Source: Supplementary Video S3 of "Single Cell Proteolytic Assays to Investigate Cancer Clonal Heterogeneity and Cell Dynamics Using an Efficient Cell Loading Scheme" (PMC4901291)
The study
The authors build a microfluidic chip to measure protease activity in single breast cancer cells. They combine it with a second, separate microfluidic device in which single cells are isolated and grown in suspension into spheres, each derived from one cell (clonal).

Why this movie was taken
It is part of the description of how the sphere-forming device is loaded. Live MDA-MB-231 cells (human breast cancer line) in culture medium are carried in by gravity flow, set by a 5 mm liquid height difference between inlet and outlet (about 0.04 µL/min), without an external pump. The device has a capture site and a serpentine path; the capture site already holds a cell. The view is a single greyscale panel without visible labels, apparently transmitted light; no fluorescent marker is mentioned for this movie. The paper gives no frame interval, playback speed or scale bar for it.

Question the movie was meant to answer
When the capture site is already occupied, what happens to another cell that arrives with the flow, and to the cell already there?

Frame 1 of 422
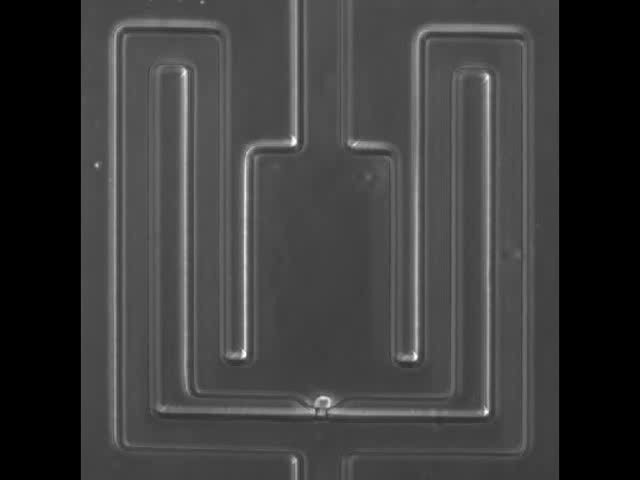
A single MDA-MB-231 breast cancer cell is held at the mouth of a narrow gap, probably by the pressure of medium trying to pass through it. Its exposed side is a smooth dome, as expected for a cell in suspension with nothing spread beneath it, while its base looks flattened where it meets the gap. Its refractile edge stands out without any label. The cell sits on the chamber side of the gap, which suggests that medium enters from the channel above and leaves through the one below.

From the wide central chamber, medium has two kinds of route: the short gap, or the long serpentine arms on either side that rejoin the outlet. In a closely related chip, the short central path has the lower resistance and draws the first cell in, its 10 by 15 µm opening stops the cell, and later cells prefer the serpentine path (PMC4904376). A lodged cell, acting as a soft plug, should raise the gap's resistance and divert most flow into the arms, keeping the founder of each sphere single. The movie tests this, and whether the resident cell is squeezed through or dislodged.

For now the site is occupied by what looks like one smooth-edged cell without obvious blebs, and no newcomer is clearly recognisable in the chamber. A still frame cannot show flow or viability.

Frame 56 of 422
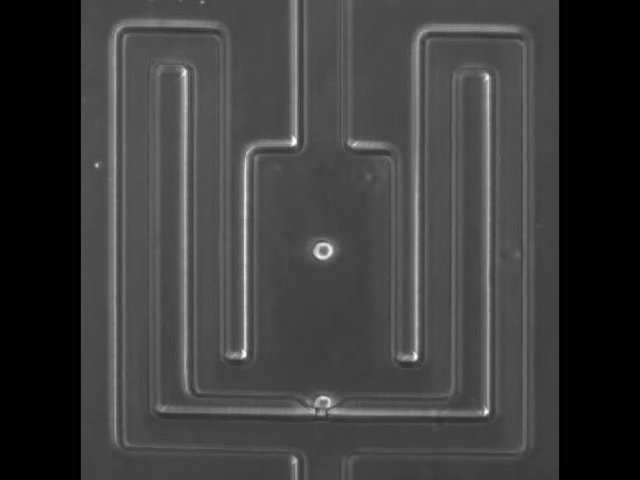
A second MDA-MB-231 cell has come down the inlet channel into the chamber, carried passively by the medium. Its travel confirms the flow direction inferred earlier. It covers ground quickly in the narrow inlet, then slows about fourfold once inside the chamber, which is roughly four times wider. Continuity explains this, since the same volume of medium crosses a larger section at lower speed. Active crawling is unlikely, because the cell stays round, without protrusions, and simply follows the local flow.

The newcomer keeps to the midline, pointing it straight at the resident. Its outline does not visibly stretch on the way in, so hydrodynamic stress is probably too gentle to deform its cortex. The resident cell stays seated in the gap with no visible change in shape, so it resists the sustained pressure. The newcomer has not yet reached the openings to the side arms, so whether it is diverted remains undecided.

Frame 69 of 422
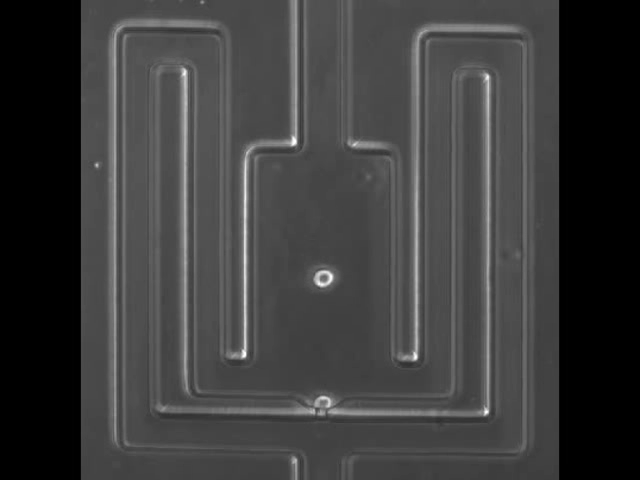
The newcomer is still a passive passenger, carried straight toward the resident by medium moving at a nearly constant rate. It advances about one and a half cell diameters in even steps and stays on the midline, as expected where the chamber keeps the same width. All the medium must pass through this stretch however it later divides, so the steady pace points to stable total flow but cannot yet tell how much leaks past the resident.

The newcomer's outline stays nearly circular, slightly longer along an oblique axis lying mostly across the flow, with no protrusions. Such a small departure from a circle, with little change in direction, shows neither stretching along the stream nor clear tumbling. The cell probably rides where the flow is only weakly sheared, although a nearly round cell could turn without showing it.

The resident keeps its shape and seat, so its cortex still bears the pressure without visible yielding. The newcomer remains upstream of the side-arm openings, so its route is undecided.

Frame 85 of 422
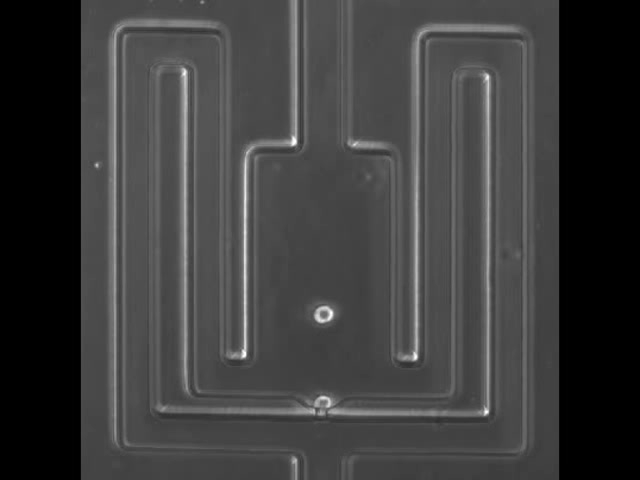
The medium still carries the newcomer passively toward the occupied site: it moves just under two cell diameters further along the midline at practically the same average pace as before. The stream around it has therefore not yet turned noticeably toward the side arms. If the resident seals the gap well, the midline ahead should become a near-stagnant zone, where the newcomer would slow and small asymmetries would decide which arm it takes. If medium leaks past the resident, some pull toward the gap would remain. The newcomer is still about two diameters short of the arm openings, so its unchanged speed does not separate these possibilities.

The newcomer keeps a slightly oblique, nearly circular outline with little change in orientation, as expected for a slightly non-spherical cell riding with little rotation. The resident stays seated and its visible outline is unchanged, with no sign of being squeezed through.

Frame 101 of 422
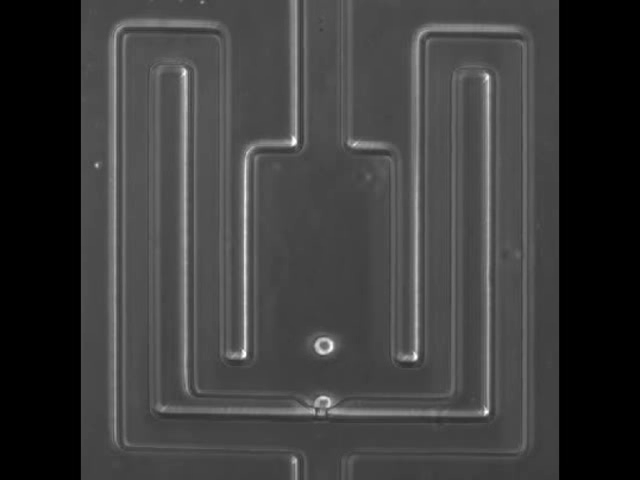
The newcomer is probably starting to feel the stream divide ahead of it: after its steady drift, it now loses a little speed, advancing about one and two-thirds diameters, with slightly shorter steps toward the end. Its leading edge is almost level with the wall tips beyond which the side arms open. The medium there can spread toward both arms, so the midline flow in front of the occupied gap should weaken. Tiny particles still stream down the inlet, which makes a general stop of the gravity flow unlikely, but a small drop in total flow would look similar.

The newcomer stays on the midline, as expected if the two arms draw about equally and cancel sideways. Slowing this slight fits the plug idea but also a partial leak past the resident. The next few diameters should be more telling. The resident remains seated without visible deformation, and the newcomer, still about three diameters away centre to centre, has not touched it.

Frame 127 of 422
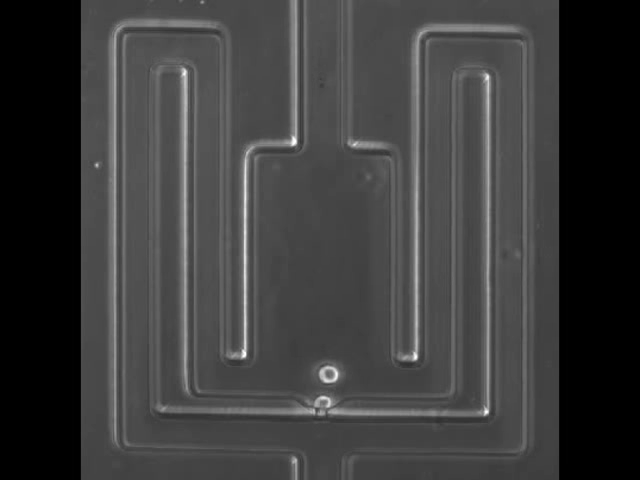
The stream probably now divides around the occupied site, and the newcomer feels it. Its forward drift averages a little over half the previous pace, and it covers only about one and a half diameters over a longer interval. The slowing is progressive: by the end, past the wall tips, the cell advances at about a third of its early chamber pace. There its path also bends, shifting about a quarter diameter toward one arm. Because specks in the inlet keep advancing, supply continues, although a drop in total flow could add to the slowing.

This supports the plug idea: flow toward the resident weakens, so a small off-centre displacement can grow as medium spreads sideways. In the companion movie of the same chamber design with an empty site, an arriving cell at the same level still keeps nearly nine tenths of its own chamber pace. Some leakage past the resident remains possible, since the newcomer still moves mainly forward.

The two cells are now separated by roughly two thirds of a diameter of medium without visible contact, and the resident stays seated with its outline unchanged. The newcomer's turn is only beginning, so brief contact or escape is still undecided.

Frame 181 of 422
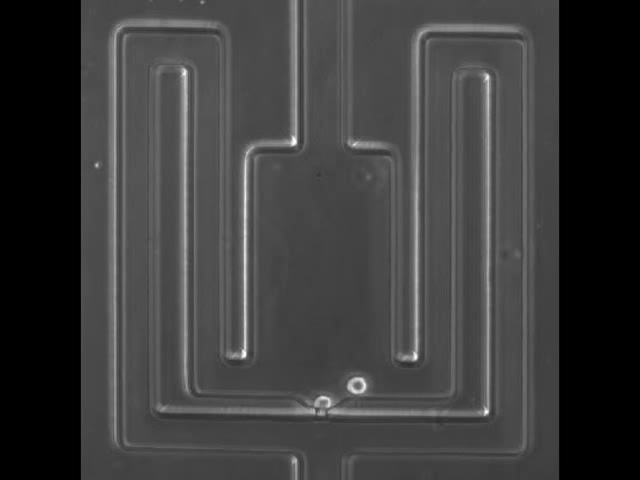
The occupied site now turns the newcomer away. The cell's approach dies out within about the first half of the interval, after only about half a diameter more forward. Its sideways drift continues toward one arm for about one and a half diameters, fastest in the last stretch. This is what medium splitting around a plugged gap should do to a passive cell: the forward stream weakens and the sideways stream strengthens with distance from the resident. The nearby end wall also blocks forward motion and may slow the cell beside it. With the site empty, in the companion movie, an arriving cell instead nearly doubles its pace over its last step or two and enters the gap mouth, so the resident's presence best explains the difference.

The two cells pass closest with about a third of a diameter of medium between them, and I see no contact or sticking. Any leak past the resident is thus probably too weak to draw the newcomer in, though not excluded. A drifting speck shows that medium still arrives, but not that total flow is constant.

The resident keeps its seat and shape, so the close pass neither dislodges it nor pushes it through. The newcomer stays round and has not yet entered the arm's long stretch.

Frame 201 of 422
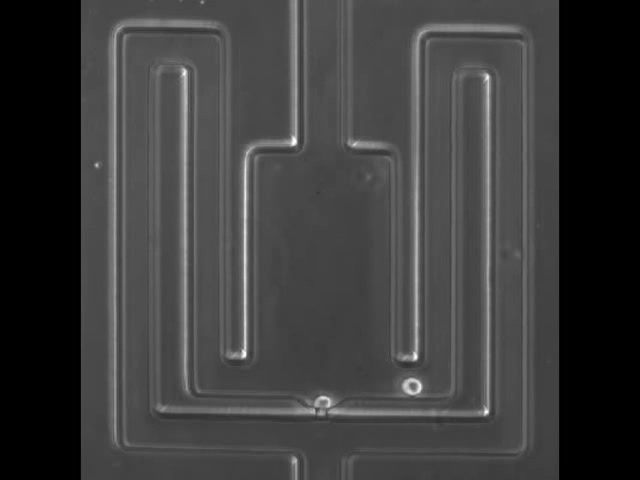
The flow now commits the newcomer to one side arm: it has moved about three cell diameters sideways, parallel to the end wall, and lies in the mouth between that wall and the wall tip. It picks up speed throughout, smoothly and nearly fourfold. Each step grows roughly in proportion to its distance from the resident, as expected for a passive cell leaving the weak-flow zone of a dividing stream. Nearer the mouth, the arm's share of medium is also funnelled into a much narrower passage, so it must run faster.

The newcomer passes this mouth without visible squeezing and stays nearly round, without protrusions. It shows no pull back toward the gap, so any leak past the resident is too weak to recapture it. The resident remains seated and unchanged. The newcomer has yet to turn into the arm's long stretch.

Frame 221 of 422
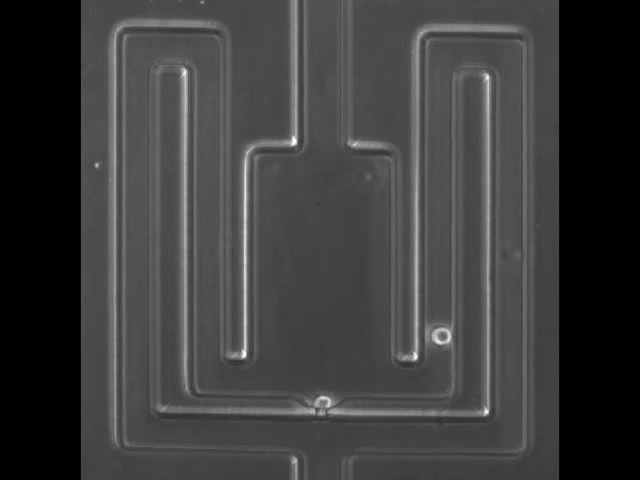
The medium now carries the newcomer into the arm's long stretch, so the occupied site has turned it away rather than capturing it. The cell crosses the mouth, slows by about a third as it rounds the bend, and then heads back toward the inlet end, opposite to its approach. Such a reversal within the channel is best explained by the arm's stream.

Over the whole turn, it covers a little under four diameters, averaging about 1.7 times its earlier chamber pace. The narrower passage should speed it up even with only part of the medium, while slower flow along the corner and nearby walls probably holds it back. Once in the straight stretch it picks up speed again.

The newcomer takes up most of the arm's width yet stays round, without visible squeezing or sticking. A dark speck creeps down the chamber, showing that medium still arrives. The resident remains seated and unchanged, so diversion has not visibly disturbed it; passage to the outlet is still to be seen.

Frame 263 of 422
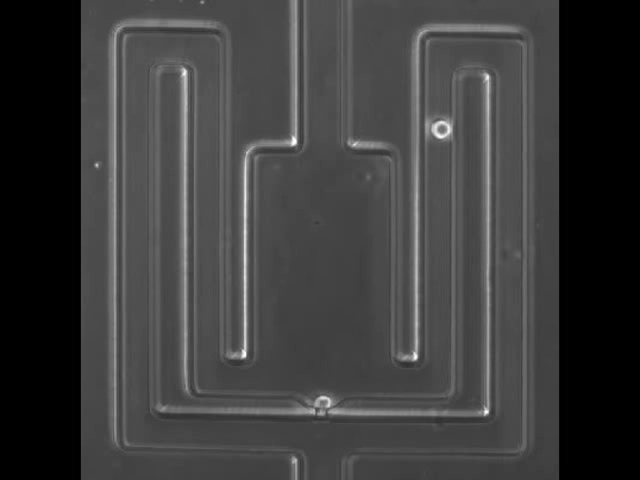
The side arm carries the newcomer along its long stretch, about eleven cell diameters back toward the inlet end, at about 2.3 times its earlier chamber pace. The arm is about one fifth as wide as the chamber, so half the medium in each arm would make the stream about two and a half times faster. A cell filling most of the width should lag somewhat, so this fits a well-plugged gap but cannot measure small leaks.

The cell speeds up slightly after the bend, then holds a nearly constant pace to the end of the interval. That steadiness is what a straight passage of constant width should give if the split of flow is stable, and it shows no surge.

The newcomer stays round near mid-channel without halting. It fills about two thirds of the width, so both walls are close, but adhesion does not visibly hold this normally adherent line during the passage. The resident keeps its seat and shape. The arm's hairpin bend still lies ahead.

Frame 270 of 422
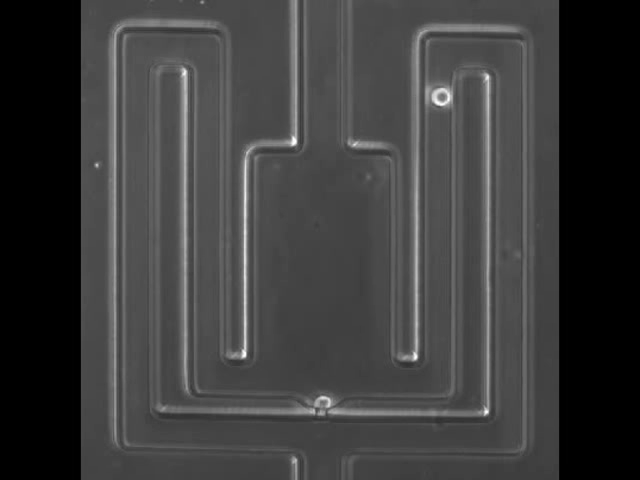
The side arm's stream keeps carrying the newcomer back toward the inlet end at practically the same pace. The cell advances a little under two diameters and lies about one and a half diameters short of the wall tip where the hairpin begins. Steady transport fits a straight passage of constant width with a stable share of the medium.

The cell does not truly halt: its apparent pauses are repeated images, and each new image brings a step of the same length. Nothing therefore suggests a transient grip on the wall or a surge of flow.

The newcomer stays round and keeps near mid-channel with a narrow margin of medium on either side, without visible flattening or tethering. Any wall contact out of view above or below is too weak or brief to hold it. The resident remains seated and unchanged, still acting as the probable plug that sends medium into the arms.

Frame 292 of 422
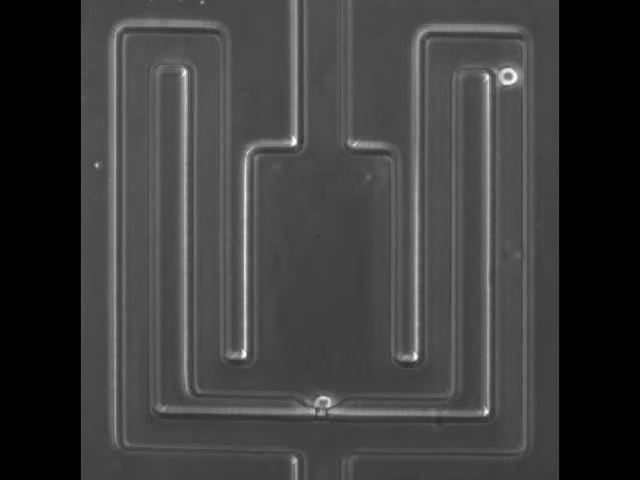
The side arm's stream carries the newcomer through the hairpin and starts it toward the outlet. The cell travels almost six diameters around the wall tip, at close to its average pace in the straight arm, so its supply of medium appears to hold steady.

The cell cuts close to the inner corners and runs near mid-channel between them, as expected for a passive particle in slow, viscosity-dominated flow, where inertia is too weak to throw it outward. It slows only slightly at the corners, by roughly a tenth, and regains its straight-arm pace while crossing the tip. The channel is locally wider at a corner, which would account for such small dips.

The newcomer stays round, with no visible stretching or tethering at the wall, so shear in the bend seems too mild to deform it. The resident keeps its seat and shape. Passage to the outlet is now probable, though not yet shown.

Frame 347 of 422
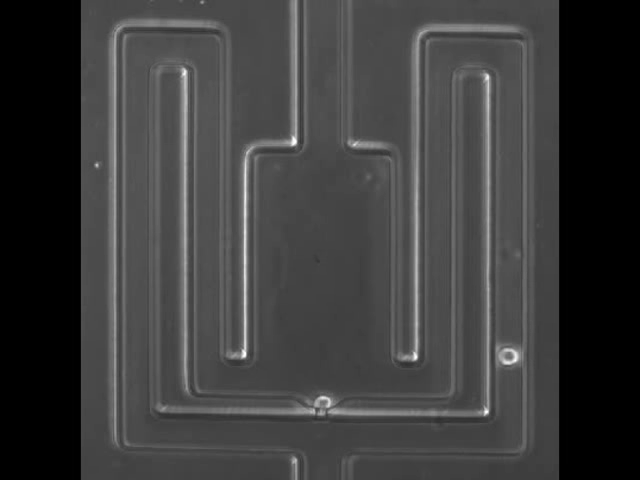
The side arm's stream now carries the newcomer down the outer limb toward the outlet, about fifteen cell diameters. Its pace matches that in the inner limb, as expected when the same medium flows through two limbs of similar width in series. From the bend onward the cell keeps an almost constant speed, varying by only a few percent. That steadiness argues for a stable split of flow and against real surges.

The newcomer travels near mid-channel and passes a stationary smudge without slowing, so no adhesion is apparent. Its outline is slightly wider across the flow, as it was in the inner limb. Stretching along the stream would elongate it the other way, so deformation by flow is unlikely; a slightly non-spherical cell, or light from the nearby walls, could give this shape.

The resident remains seated and unchanged, still probably plugging the gap. The newcomer is roughly four diameters short of the last turn toward the outlet, so its exit remains to be seen.

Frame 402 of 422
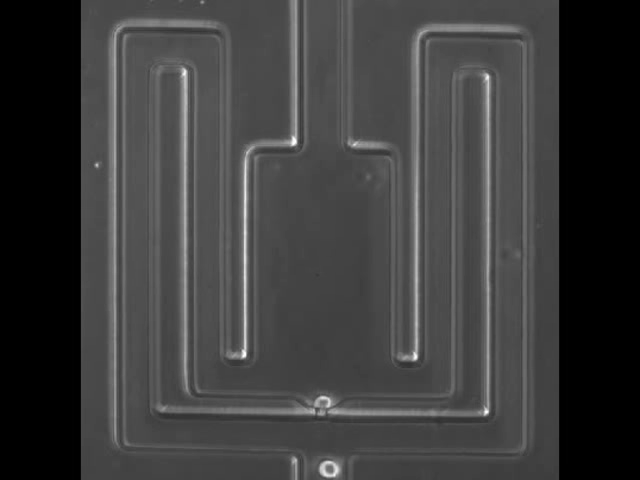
The flow has now completed the bypass: the side arm delivers the newcomer past the occupied site and into the outlet channel, while the resident stays in its gap. For this one arrival, the movie answers its question: the second MDA-MB-231 cell neither joins nor displaces the first.

Over about fourteen diameters, the newcomer slows by some 15 percent as it cuts the last corner, then runs almost steadily along the collecting channel at nearly its outer-limb pace. It slows slightly again as it turns into the outlet, then takes its longest step of this stretch. A faster stream is expected there, where the two arms' flows merge.

The newcomer enters the outlet slightly toward the side it came from, as expected if the arms' streams join side by side without mixing. No deflection is visible as it nears the exit of the gap, arguing weakly against a strong leak. It remains rounded, and the resident's outline is unchanged, but viability and later clonal growth are not tested here.

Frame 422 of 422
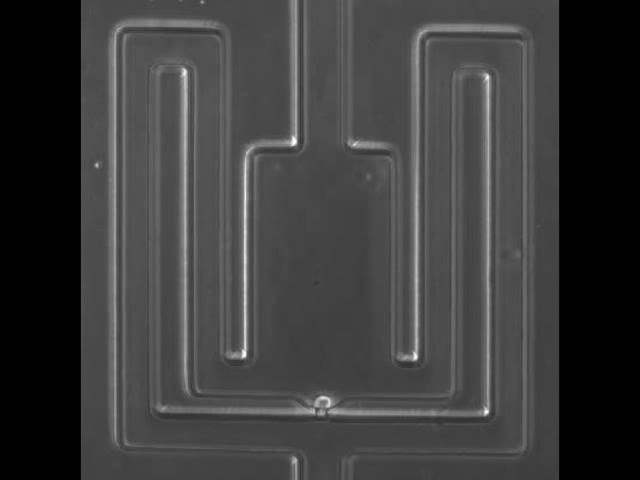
The medium has flushed the newcomer out, leaving the resident MDA-MB-231 cell alone at the site. The newcomer, last seen in the outlet channel, is gone within the first few frames. It must have moved at least about one diameter in that time, somewhat faster than its average in the side arm. That pace would be expected where both arms' streams merge, but its exit out of view gives only a lower limit.

A dark speck in the chamber still creeps toward the gap, by less than half a cell diameter, so medium keeps arriving. It moves several times more slowly than the newcomer did there, probably because it lies close to the floor or ceiling, where flow is slowest. It was just as slow while the newcomer was still running steadily down the arm, so a late drop in total flow is an unlikely cause.

The resident stays rounded and seated under this continuing flow, neither pushed through nor released. In this single trial, occupancy is thus maintained by one cell, though how tightly it seals the gap remains unmeasured.

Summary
A rounded MDA-MB-231 cell occupies a short, narrow gap and probably works as a living plug, raising the gap's resistance so that most medium takes the two longer side arms. The paper gives no frame interval, so times are frame numbers; many frames repeat the image before, and the cell's steps are smooth once repeats are set aside. A second cell enters view near frame 5 and reaches the chamber by about frame 25, carried passively along the midline toward the resident. It slows from about frame 101, clearly by 127, as the stream divides. By frame 181 its approach has ended without visible contact and it drifts sideways. It lies in one arm's mouth at frame 201, travels back toward the inlet end at about 2.3 times its chamber pace, is past the hairpin by frame 292, reaches the outlet channel by 402 and is out of view within the first few frames after that. Its rounded shape and flow-following path argue against crawling. The resident keeps its seat and visible outline throughout, so its cortex and nucleus probably resist entry into the gap at this low driving pressure.

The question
The arriving cell is turned away, carried around one side arm and flushed out, while the resident stays in place. Frames 101 to 201 show the slowing, the close pass and the diversion; frames 221 to 402 show the bypass, and frame 422 shows one cell left at the site. The movie answers clearly for this single arrival. It answers only partly for the general case: it does not give the success rate, or show what happens with clumps, smaller cells or higher flow. The companion movie of an empty site supplies a comparison: there the arriving cell nearly doubles its pace in its last step or two and lodges at the gap, whereas here the newcomer slows to below a third of its chamber pace before turning aside. That supports the plug mechanism, as does the same group's description of a closely related chip (PMC4904376), but with one cell in each movie and no leak measurement it is not proven.

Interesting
First, the resident shows no visible creep into the gap or blebbing. This could mean that cortical tension and nuclear stiffness balance the pressure, although a small tongue inside the gap would be missed. I am fairly sure of the stable outline and unsure of the cause. Raising the pressure stepwise with and without blebbistatin or latrunculin, with labelled actin and nucleus, would test it.

Second, the newcomer passes about a third of a cell diameter away from the resident without sticking. Flow may simply prevent contact, or brief contact may be too weak to bind; I favour the first. Tracking many arrivals with tracer beads, at lower flow and with more adhesive cells, would separate these.

Third, the newcomer fills about two thirds of the arm's width, near mid-channel, and passes without arrest although this line normally adheres. It may not touch the walls, the passage may be too brief, or the surface may be non-adhesive, as in the related chip, whose culture area is coated with polyHEMA (PMC4904376); I cannot tell which. Stopping the flow for graded times on coated and uncoated surfaces, then restarting it, would show how quickly adhesion develops.

